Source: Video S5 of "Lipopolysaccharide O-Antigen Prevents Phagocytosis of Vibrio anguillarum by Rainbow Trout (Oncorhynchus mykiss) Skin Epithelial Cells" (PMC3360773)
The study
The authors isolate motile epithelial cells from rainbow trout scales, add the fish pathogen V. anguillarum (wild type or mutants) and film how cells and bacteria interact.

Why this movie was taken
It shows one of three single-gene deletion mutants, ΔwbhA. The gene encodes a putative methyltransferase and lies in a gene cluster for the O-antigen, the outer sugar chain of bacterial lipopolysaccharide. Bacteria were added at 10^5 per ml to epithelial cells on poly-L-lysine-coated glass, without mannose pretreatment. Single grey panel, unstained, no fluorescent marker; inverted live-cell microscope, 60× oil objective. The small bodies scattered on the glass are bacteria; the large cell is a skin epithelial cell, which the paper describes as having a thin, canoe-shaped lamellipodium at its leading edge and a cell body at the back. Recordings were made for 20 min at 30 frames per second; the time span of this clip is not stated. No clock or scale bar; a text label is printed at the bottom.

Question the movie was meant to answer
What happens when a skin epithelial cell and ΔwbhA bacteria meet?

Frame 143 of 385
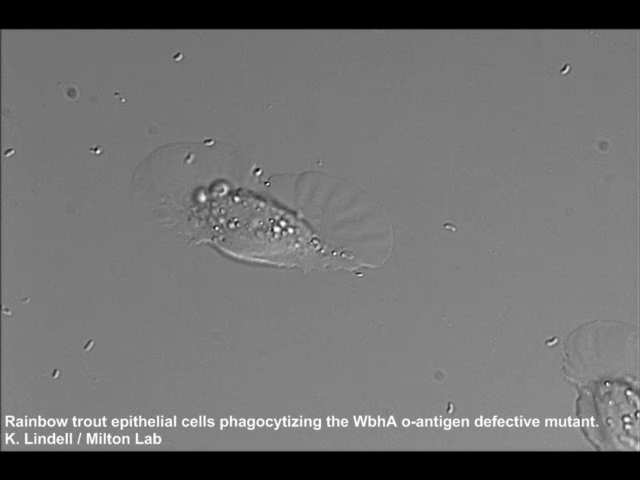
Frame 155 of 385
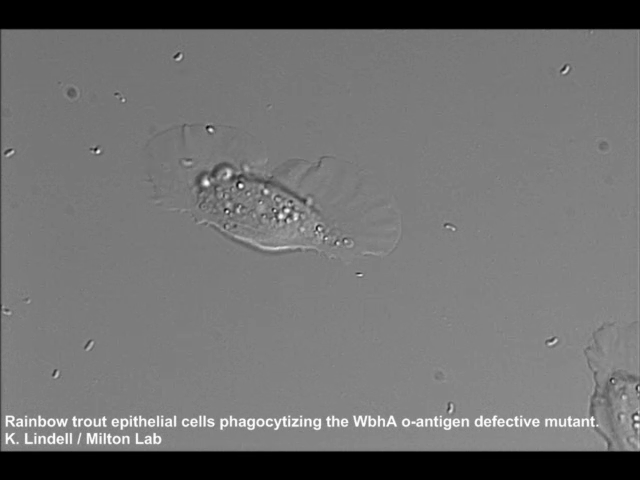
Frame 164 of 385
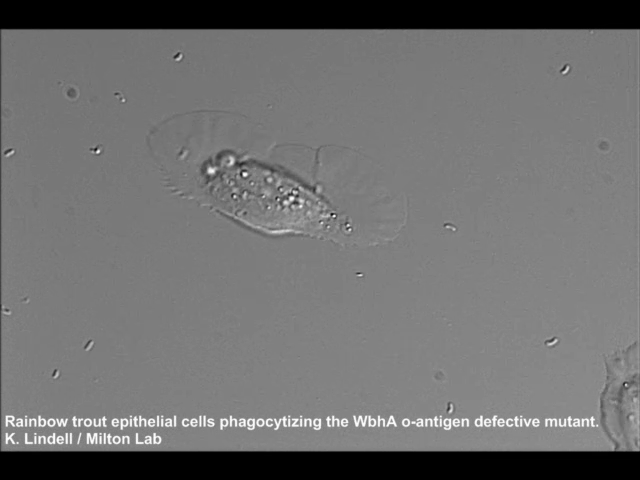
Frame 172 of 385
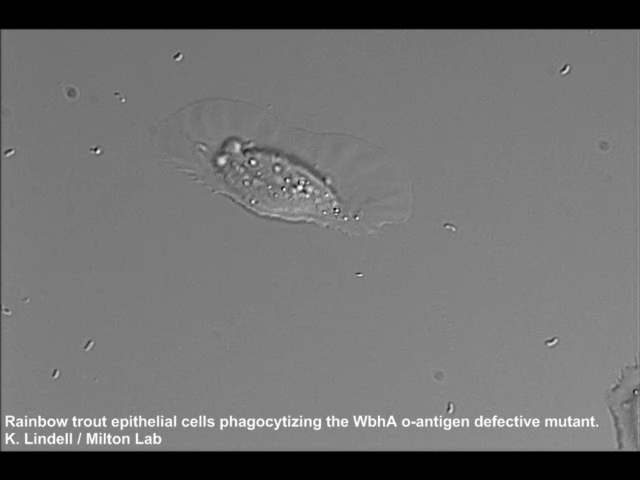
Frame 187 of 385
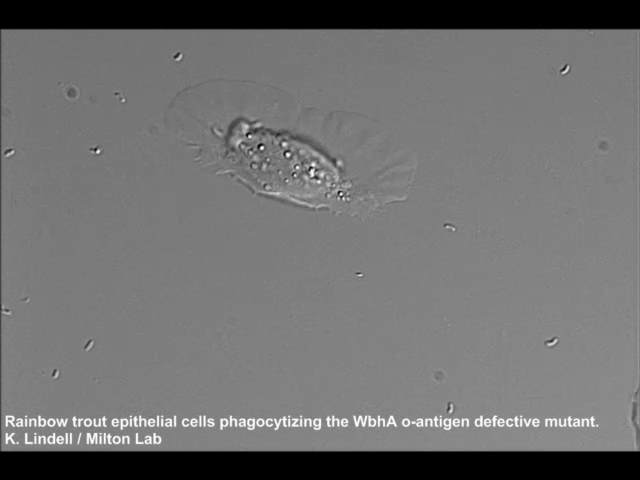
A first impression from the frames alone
Captured rods cross the lamellipodium toward the body faster than the body approaches. Seen: one rod inside the front lobe travels sideways toward the bulge around frames 164-172. A later rod creeps, then jumps several of its own lengths toward the bulge around 249-256. The second rod outpaces both the retracting flank and the body. Established: actin in keratocytes flows inward, fastest near the myosin-rich body ends. Inference: the rods become coupled through membrane to this flow after a weakly coupled phase, a drag-in route rather than simple overrunning by the cell.

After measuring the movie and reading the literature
Some captured bacteria outrun the approaching cell body
In this movie, two of three tracked bacteria caught on the thin front of a crawling fish skin cell moved toward the cell body, for a short time, about 1.5 and 2.9 times faster per frame than the body itself was moving.

The cause of these movements is untested: it needs labelled actin, inhibitors and inert beads, and these movies are unlabelled. What can be tested is whether bacteria caught on a crawling skin cell's thin front are merely caught up by the body, or also move toward it. In this movie 2 of 3 tracked rods do the second for a short time.

Rod 1 is first carried outward with the front lobe, and its gap to the bulge grows from 34 to 38 pixels. At frames 164-172 it moves at 2.58 pixels per frame against 1.74 for the bulge, which is receding along the joining line; afterwards the two speeds are nearly equal, 1.46 and 1.30. Rod 2 lies still until the rim arrives, approaches at uneven speed, and at 249-256 moves at 4.15 against 1.42 for the body. It is one continuous object throughout, and it starts before its flank edge retracts. The third rod, on the right, is not fast: 0.39 against 0.56. Duplicate frames lie outside the two rods' window, and rods fixed to glass step only 0.1-0.2 pixel. So simple overrunning is excluded for these two episodes.

The proposed mechanism, weak holding followed by coupling to inward actin flow, is only partly supported. Motion directed inward at the flank fits it. Against it, rod 1 keeps wobbling by 4.5 pixels per frame just after its fast phase, rod 2 had an earlier quicker approach, and, on an inferred time scale, rod 2's burst is well above the 46 nm/s of beads riding actin in fibroblasts. Flank contraction, a ruffle near rod 2 and the bacterium's own motility remain possible.

It is not a general rule. Over four mutant movies, 3 of 9 hand-picked rods outran the body: two here and one in the wzm movie, at 1.67 against 0.52. None of two did so in the wzt movie, none of two in the transposon movie, and none of two in the wild-type movie. No strain difference can be claimed.

The paper already says that mutant bacteria attach to the lamellipodium and migrate along it to the body. Figures 1, 4 and 5 show positions, internal bacteria and percentages, but no speeds. Surface-bound particles moving inward on a lamellipodium are well known. What is left as new is small: in a few rods, the bacterium's own movement has been separated from that of the body.

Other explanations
1. Simple overrunning by the cell. Excluded for the two fast phases: the body recedes along the joining line as the gap shrinks. It does describe the S3 and S2 rods tracked. Likelihood for the two fast phases <0.05.

2. Passive drag by retraction of the whole flank. For: the flank retracts during 252-262 and near rod 1. Against: rod 2 gains about 10 px before its edge moves. For rod 1 the flank was read only by eye, so this is weaker. Likelihood 0.2.

3. The bacterium's own motility. For: rod 1 reorients and steps 4-5 px per frame, before and after its fast phase; the paper reports displaced wild-type cells swimming away. Against: both runs are directed at the bulge; rod 2's path is smooth (residual about 0.9 px). Likelihood 0.15.

4. Pull by a membrane ruffle or bleb. A faint disc lies between rod 2 and the body at 251-253. Likelihood 0.1.

5. Tracking or timing artefact. No duplicates in the window; the body does not jump at 249-256; fixed rods stay still. Likelihood <0.03.

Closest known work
Nearest opened: PMC3360773 (source): the same travel along the lamellipodium to the body, in words. Left as new: only the separation of rod motion from body motion, in a few rods.
PMC5299216 (opened): beads on a fibroblast lamellipodium move rearward at 46 nm/s, equal to actin flow and slowed by actin inhibitors. Same kind of transport; differs in cell type, inert bead and speed.
PMC3791455 (passages opened): macrophages lift E. coli by protruding a lamellipodium beneath; no inward movement of surface-bound bacteria by filopodia contacts. Same capture problem, different outcome.
PMC2518865 (abstract excerpt only): virus particles make directed runs on filopodia and retraction fibres. Similar mixed modes, smaller particle.
PMC5705165 (abstract excerpt only): model of graded centripetal actin flow and edge retraction; general support.
From memory only: keratocyte work with gold particles and beads; not retrieved by searches.

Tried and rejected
Right-hand rod in S5 as a third fast case: the first track slipped to a neighbour; the repeat gave 0.39 against 0.56, not fast. S3 and S2 rods as repeats: all four mainly overrun. Third S4 track: dropped because it converged on the second rod's pair, and its value (0.17 against 0.52) was also against the claim. A clean two-step switch: rejected as a claim, because rod 1 wobbles on after its fast phase and rod 2 has an earlier quicker approach. Actin flow from unlabelled folds: not attempted as unreliable. Absolute speeds: estimates only.

